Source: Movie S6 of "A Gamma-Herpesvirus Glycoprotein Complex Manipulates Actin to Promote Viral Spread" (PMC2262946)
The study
The authors infect cultured cells with normal or mutant MHV-68, or transfect them with single viral genes, and use fixed and live imaging to study the surface of infected cells and how virus passes between cells. Two viral membrane proteins are of interest: gp48 (gene ORF27) and ORF58.

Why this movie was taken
It is one of a pair comparing virus without and with gp48. NIH-3T3 mouse fibroblasts were infected with gp48-deficient MHV-68 (0.3 p.f.u./cell, 16 h), so infected and uninfected cells lie side by side. Top panel: eGFP fused to ORF58 (green), made only by infected cells. Bottom panel: the same field in transmitted light (apparently phase contrast). Live confocal imaging, one frame every 20 s for 10 min; clock printed. Scale bar 20 µm. The main text cites Movies S6 and S7 with the genotypes the other way round; the movie caption is followed here.

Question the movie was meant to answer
When the virus lacks gp48, what do the surfaces of infected cells do over 10 min, and what contact, if any, do they make with uninfected neighbours?

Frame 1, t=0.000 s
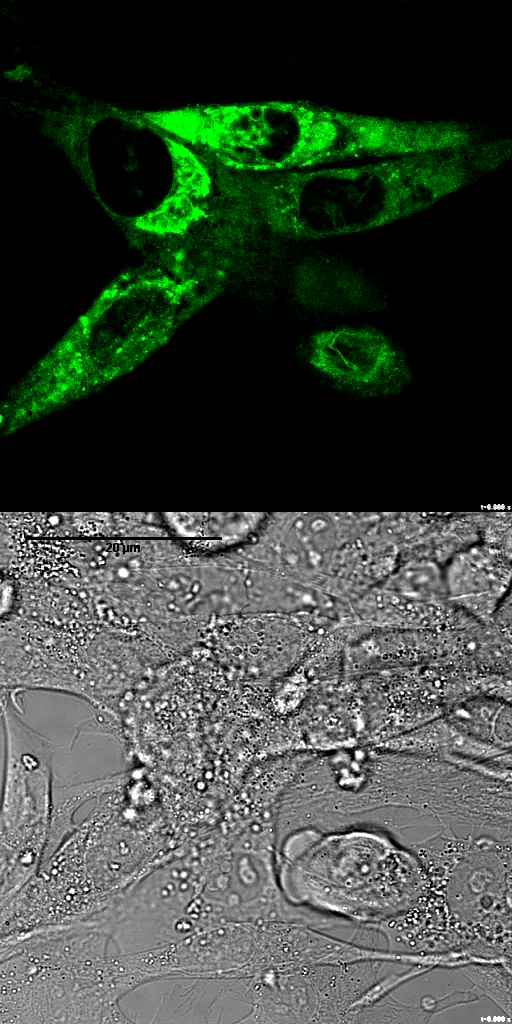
The system is a monolayer of mouse fibroblasts in which MHV-68 has taken over some cells while others carry no detectable viral reporter. An infected cell makes viral membrane proteins on the ER and sends them through the secretory pathway toward sites of virion assembly and the cell surface. Fibroblast surfaces are normally reshaped by cortical actin, and a virus could exploit this to reach neighbours. ORF58-eGFP marks infected cells and shows where ORF58 membrane protein resides; removing gp48 tests whether the surface still becomes active and touches other cells.

At this moment most ORF58 appears to be inside the cells. It forms reticular and granular pools around dark nuclei, densest in a crescent beside one very large nucleus, probably ER and Golgi-related membrane. Thin labelled lines across some nuclei are probably folds of the nuclear envelope, which is continuous with the ER. The infected cells have fairly smooth labelled margins, with no obvious fringe of protrusions. One labelled cell is rounded and blebbed in transmitted light, but its blebs carry little ORF58, so they may reflect infection stress. Many adjacent cells are unlabelled, so they are uninfected or not yet expressing ORF58 detectably. One still frame cannot show whether surfaces move or contacts form.

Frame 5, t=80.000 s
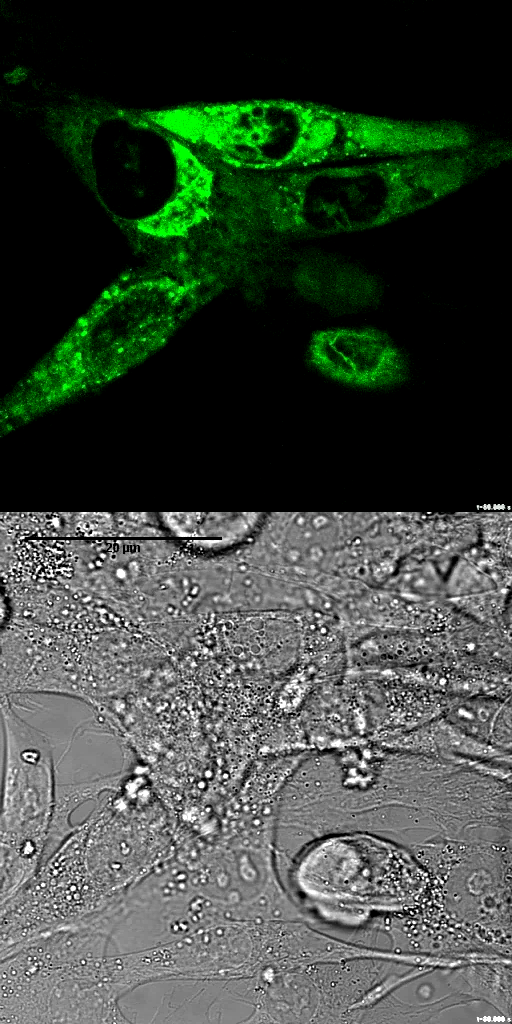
The rounded infected cell is blebbing continuously, with its bulges moving around the cell body. The bleb at one end is gone within 20-40 s, others swell along the lower flank, and by 80 s a new lobe protrudes from the lower end. Filling within 20 s fits a known cycle in which cortical myosin raises pressure, membrane pops off the actin cortex, and a rebuilt cortex pulls it back; collapse within 20-40 s is quicker than the 1-2 min usually given for retraction (PMC4632591), and neither actin nor myosin is labelled here. Retraction implies the cell can still contract, though early apoptosis could look similar.

Its ORF58 pool and nuclear-envelope folds barely change, so the internal membranes are not swept into the blebs. Any thin surface layer of ORF58 could be too faint to see.

The spread infected cells rearrange some ORF58 granules, probably by vesicle traffic, and mostly keep their outlines. The exception is their pale shared margin, where by 80 s a short, blunt ORF58-labelled lobe about 2 µm wide stands out over granules beside an unlabelled neighbour. It may be a small bleb or ruffle; contact with the neighbour cannot be told from overlap. A refractile patch flickers nearby, possibly another ruffle.

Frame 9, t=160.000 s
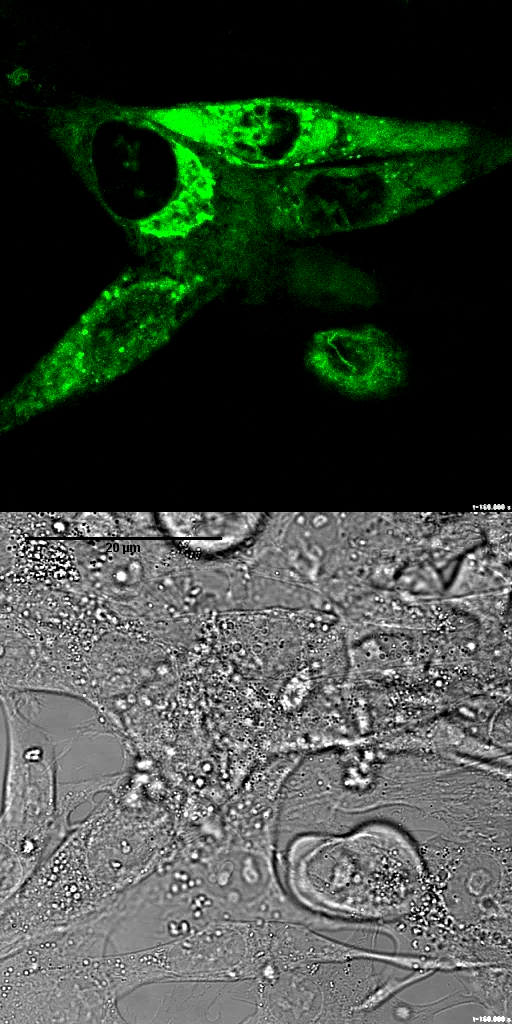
The rounded infected cell goes through another full bleb cycle, and its active side switches. The lower lobe swells within 20 s into a smooth dome about 4 µm deep, and by 120 s it has collapsed as a bulge opens at one end. By 140 s the opposite, upper flank is blebbing, and at 160 s that bleb persists beside a second lobe. Fast filling and collapse fit pressure-driven detachment and recovery of the cortex. Retraction on one side may push cytoplasm toward weak cortex elsewhere, though independent local failures could give the same sequence.

ORF58 stays around the folded nucleus and does not visibly fill the large dome, so these blebs are still not detectable as ORF58-rich structures. The end lobe comes close to a neighbour's curved margin, but transmitted light cannot separate contact from overlap, and no lasting attachment appears. At 100-120 s a thin upright strand stands above the cell's upper edge and then fades, probably a retraction fibre or thin protrusion of unknown origin.

The short labelled lobe on the crowded cells' margin persists at 160 s without lengthening. The refractile patch brightens and fades again, and thin-walled loops about 2 µm wide, without detectable ORF58, lie over the unlabelled neighbour at 140 and 160 s, so surface activity there is local and transient.

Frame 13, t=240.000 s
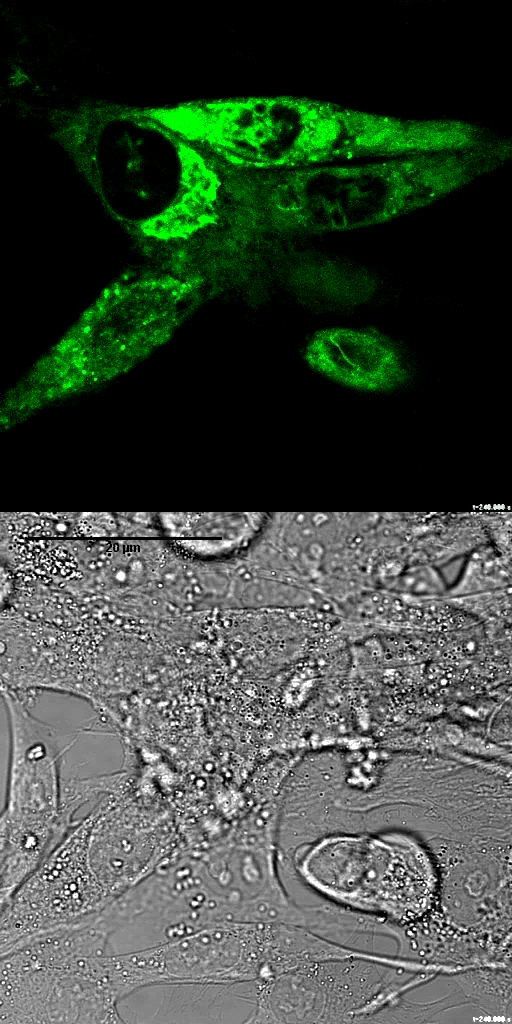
The rounded infected cell now blebs in a near-regular alternation between opposite flanks. The upper flank bulges at 160 s, the lower at 180 s, the upper at 200 s, the lower at 220 s and the upper again at 240 s, with each side collapsing as the other fills. This favours the earlier idea that the sides are coupled: cortical contraction on one flank probably drives cytoplasm through weakened cortex on the other, as in other oscillating rounded cells. At one frame per 20 s, faster cycles could be missed.

The ORF58 pool narrows from about 7.0 to 6.2 µm between 220 and 240 s at nearly constant length, perhaps squeezed by the contracting body, although it has been as narrow before. Even the 220 s dome shows no detectable ORF58.

Among the crowded cells, the refractile patch reactivates, and the thin-walled loop seen over the unlabelled neighbour at 140-160 s returns larger: at 220 s it is nearly 3 µm wide. It has largely gone by 240 s. It may be a brief ruffle or bleb, but it lacks visible ORF58, so neither its parent cell nor true contact is certain. The short labelled lobe on the crowded margin neither lengthens nor retracts; the other labelled margins stay smooth.

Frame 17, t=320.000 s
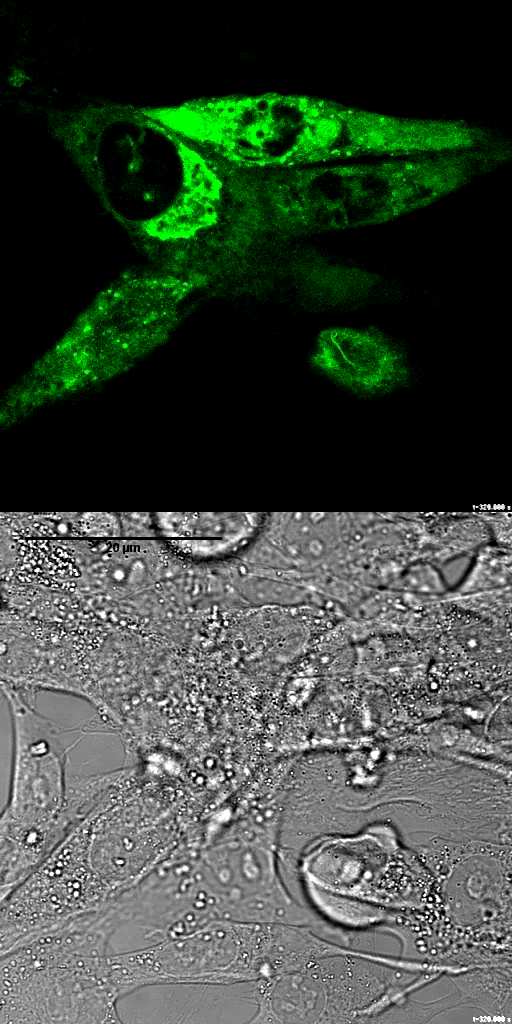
The rounded infected cell keeps blebbing, but the alternation loosens. The lower dome fills between 240 and 260 s, stays broad at 280 s as a small end lobe appears, and collapses by 300 s as the upper flank bulges. By 320 s a dome about 3 µm deep has refilled below while an upper bleb persists. Both flanks can therefore bulge together, so the coupling I proposed is looser than a strict push-pull.

At 260 and 320 s the former cell edge persists as a sharp line across the dome's base. This is probably old cortex left behind by detaching membrane, though a fold could look similar. ORF58 membranes stay within about 1 µm of it, leaving the dome beyond without detectable ORF58.

Among the crowded cells, the refractile patch rounds up, brightens and spreads within 60 s, probably ruffling, without visible ORF58 enrichment. Thin-walled loops reappear over the unlabelled neighbour at 260, 280 and 300 s, so these unlabelled membrane bulges recur rather than being a single event. The short labelled lobe beside them flattens into the margin by 320 s, having made no demonstrated attachment. Elsewhere the spread infected cells still shift granules within smooth margins.

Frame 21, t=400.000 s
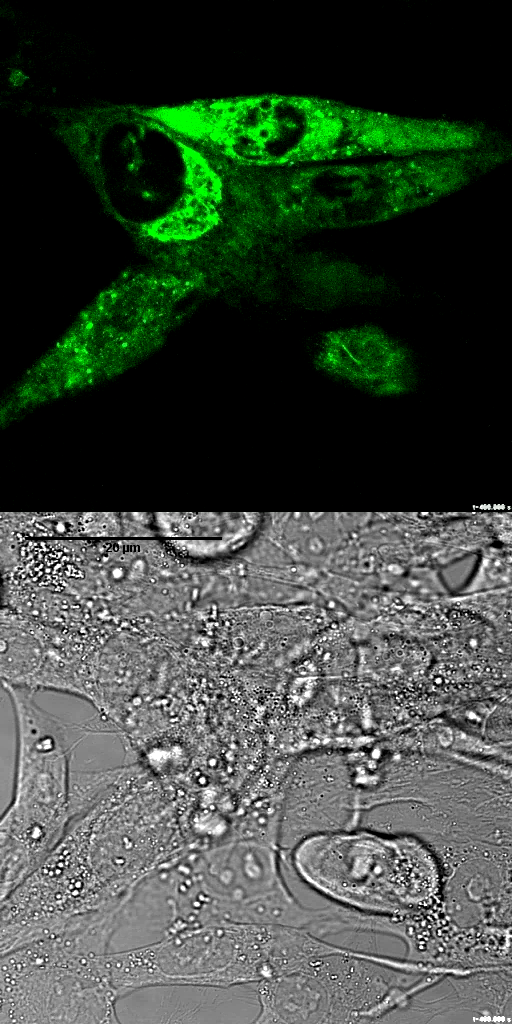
The rounded infected cell now resets its whole surface between bursts of blebbing. At 340 s its domes are gone and it is a smooth, fuller oval. By 360 s the body is narrower, with blebs on both flanks, and at 380 s an end lobe and a broad lower dome bulge together. By 400 s it is a smooth oval again. This suggests that the whole cortex alternately relaxes and contracts, probably through myosin, so side-to-side coupling explains only part of the rhythm.

The end lobe nearly meets a neighbour's curved margin, where a short thread spans the gap before and after the lobe and shows no detectable ORF58. At 400 s the upright strand seen at 100-120 s is back and more distinct, about 4 µm long, reaching from the cell's upper edge toward refractile granules on the crowded cells' border. Either could be a retraction fibre or protrusion. The strand crosses the haze of a dim, labelled infected cell, so neither its owner nor any ORF58 of its own can be assigned.

The rounded cell's ORF58 stays around its folded nucleus. The refractile patch rounds up again; the brightly labelled spread cells keep smooth margins.

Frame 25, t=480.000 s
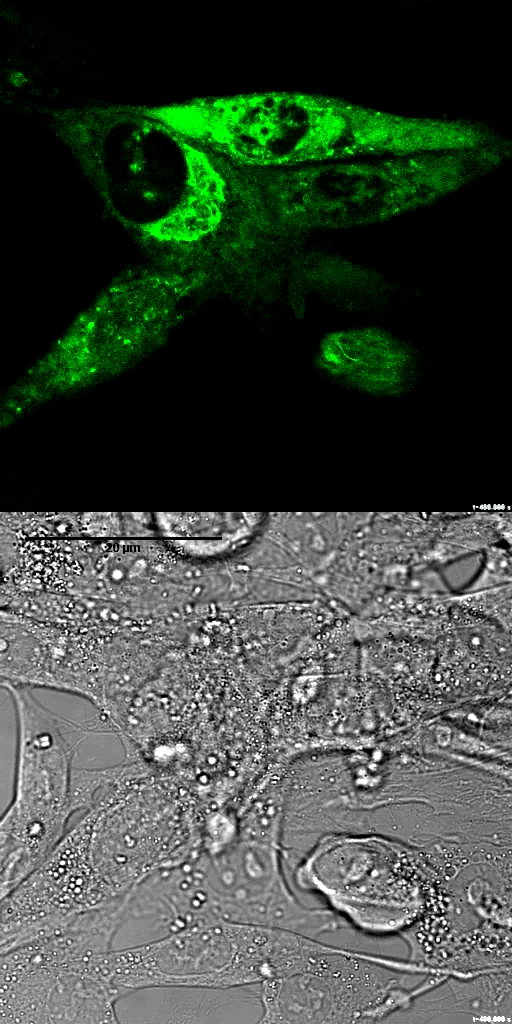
The rounded infected cell runs another burst and reset of its cortex. From the smooth oval at 400 s, a dome about 3 µm deep fills below within 20 s, with the old cell edge again sharp across its base. By 440 s that dome has shrunk and a lobe opens at the end facing the neighbour. At 460 s the body is narrower with a small upper bleb, and by 480 s a lower bulge and an end lobe have returned. Repeated recovery suggests a still-contractile cortex, although stress or early apoptosis remains possible. Its ORF58 pool hardly shifts and is not detectable in the lower dome.

The dim infected cell near the curved margin now shows labelled surface activity. At 420 s a small ORF58-labelled spike, about 2 µm long, projects from its lower corner; it persists through 440 and 460 s and by 480 s is a finger about 4 µm long. A broader, fainter labelled lobe bulges beside it at 440-460 s. Persistence over four frames makes a real protrusion likely, although this cell is largely out of focus and some of the change could be membrane entering the focal plane. Neither structure is seen to attach to a neighbour.

The upright strand fades to faint, tilted remnants by 460-480 s. The refractile patch spreads, then rounds up again.

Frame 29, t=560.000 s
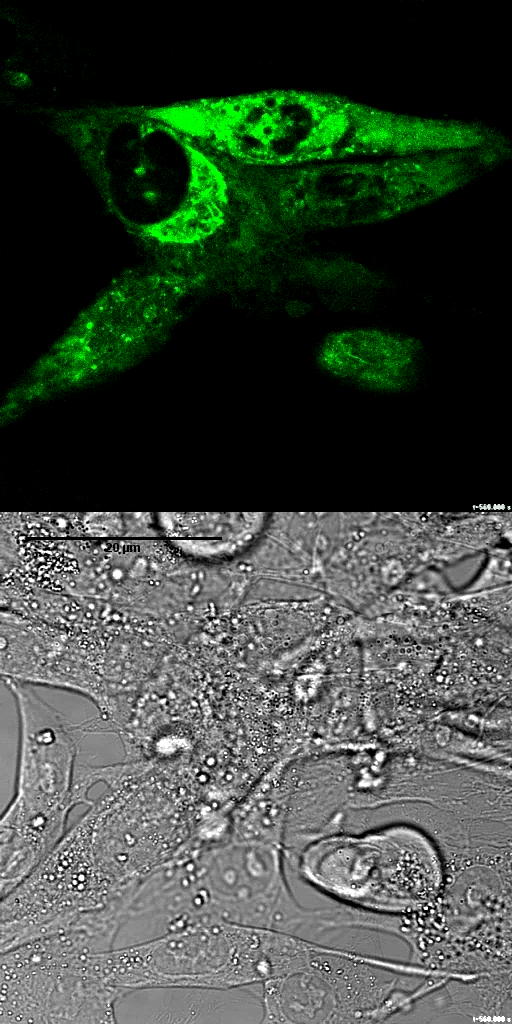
The dim infected cell's ORF58-labelled finger rounds up and separates, in this focal plane, from the cell that made it. It is shorter by 500 s, and by 520 s it is a rounded body about 2.5 µm across with a dark gap above it. It stays apart at 540 s and is briefly drawn out sideways at 560 s, near the unlabelled neighbour's curved margin. Its label is about as bright as the finger's was. A bleb or protrusion whose stalk pinched off, thinned beyond detection or left the focal plane would look like this; shed membrane is possible, and transfer to the neighbour is not shown.

The rounded infected cell keeps cycling its cortex. The lower dome collapses as the end lobe broadens at 500 s, refills at 520 s as that lobe retracts to a point, then stays broad at 540 s as the lobe returns. By 560 s a large dome opens on the upper flank at the far end, still without detectable ORF58.

The upright strand brightens again at 500 s, tilts to meet the cell's upper edge at 520 s, and is a short stub by 560 s. It probably sways through the focal plane, so fading need not mean breakage. The brightly labelled spread cells keep smooth margins.

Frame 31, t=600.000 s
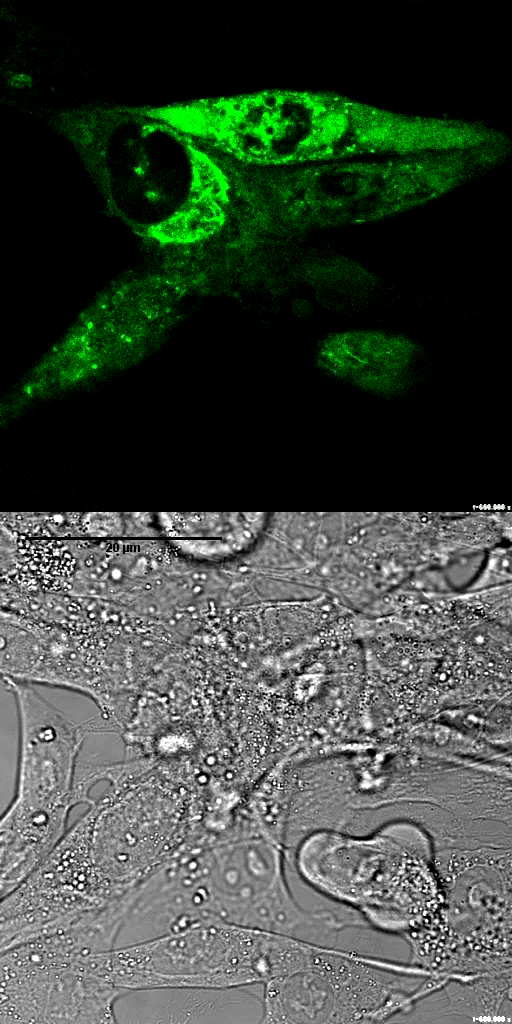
The rounded infected cell is still blebbing strongly as the movie ends, so its cortex keeps failing and recovering across the 10 min. The upper dome collapses by 580 s as an end lobe and a lower dome open. By 600 s the end lobe has broadened, the upper dome has refilled and a bulge remains below. Three lobes at once suggest a cortex weakened in several places under one shared pressure, further loosening strict alternation. ORF58 stays around the folded nucleus and is not detectable in the end and upper lobes. The end lobe again approaches the neighbour's curved margin without visible attachment, and the swaying strand fades.

The small ORF58-labelled body rounds up to about 2 µm and persists without moving toward or merging with the neighbour. The brightly labelled spread cells keep smooth margins apart from a nub about 1 µm long on the cell with the very large nucleus. Without gp48, then, ORF58 remains mostly internal here; labelled surface activity is sparse and blunt, and no labelled attachment to an uninfected cell is demonstrated. That fits gp48 being needed for a fringe of protrusions, but thin, dim or out-of-focus contacts could be missed, and this movie alone cannot assign the cause.

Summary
MHV-68-infected fibroblasts make ORF58 on internal membranes that supply virion assembly and the cell surface, and cortical actomyosin normally shapes that surface. Over 10 min without gp48, most ORF58 stayed in reticular, perinuclear and granular pools, probably ER, Golgi and vesicles. The brightly labelled spread cells shifted some granules but kept mostly smooth margins. One rounded infected cell blebbed throughout. Its flanks alternated between 160 and 240 s, bulged together by 320 s, and returned to a smooth oval at 340 and 400 s before more bursts. Domes 3-4 µm deep filled within 20 s and usually collapsed within 20-40 s, as expected if myosin-driven pressure lifts membrane off the cortex and a rebuilt cortex retracts it, though retraction is quicker than the 1-2 min usually described (PMC4632591). Several lobes were open at 600 s, so I favour shared pressure acting on changing weak spots. Labelled protrusions were few and blunt: a lobe on the crowded cells' margin (80 to about 280 s), and a spike on a dim cell at 420 s that became a 4 µm finger by 480 s and a separate-looking rounded body from 520 s. A swaying strand (100-220 s, 400-600 s), thin-walled loops over an unlabelled neighbour and a refractile patch came and went.

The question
The movie answers this partly. Without gp48, spread infected cells showed no fringe of fine ORF58-labelled protrusions (compare 0, 320 and 600 s), although the rounded cell blebbed vigorously. Loss of gp48 therefore does not abolish surface movement. The end lobe repeatedly approached an unlabelled neighbour, and the labelled lobe and unlabelled loops overlapped another in projection, but I saw no demonstrated attachment or ORF58 transfer. In the companion gp48+ movie, fine labelled fronds fringe the central cell from the start and lengthen on one side; by one automated measure this field has about a quarter as much fine labelled process per length of margin. The brightest ORF58 is perinuclear there too, so the clearer difference is ORF58 at the surface and in fronds. This supports gp48 promoting labelled fronds, but it is one field each, one focal plane, with possibly dim surface ORF58, and the genotypes rest on the captions.

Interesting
First, ORF58 ends within about 1 µm of the old cell edge in the rounded cell's clearest domes (260, 320 and 420 s), and that edge can persist across the base. The old cortex may hold internal membranes back while fluid cytoplasm enters. I am confident of the missing bulk pool, less so of the barrier. Actin, ER and plasma-membrane markers, with myosin inhibition and a caspase reporter, would test this and separate contractile blebbing from apoptosis.

Second, ORF58 spots within the outline of the very large nucleus brighten markedly from 0 to 600 s, a labelled notch deepens from its rim, and its dark section shrinks from about 72 to 56 µm². These could be nuclear-envelope invaginations, perhaps remodelled by infection. Confidence is low, because folds in other nuclei blur over the same period, so a drifting focal plane could explain much of it. Z-stacks with lamin and ER markers, compared with uninfected cells, would tell.

Third, the finger that became a rounded body could be a pinched-off bleb, a protrusion with a hidden stalk or shed membrane, possibly carrying virus. The shape change is clear, but detachment is uncertain in one plane. Faster volumetric imaging with a membrane dye and a capsid tag, then correlative electron microscopy, would distinguish these.

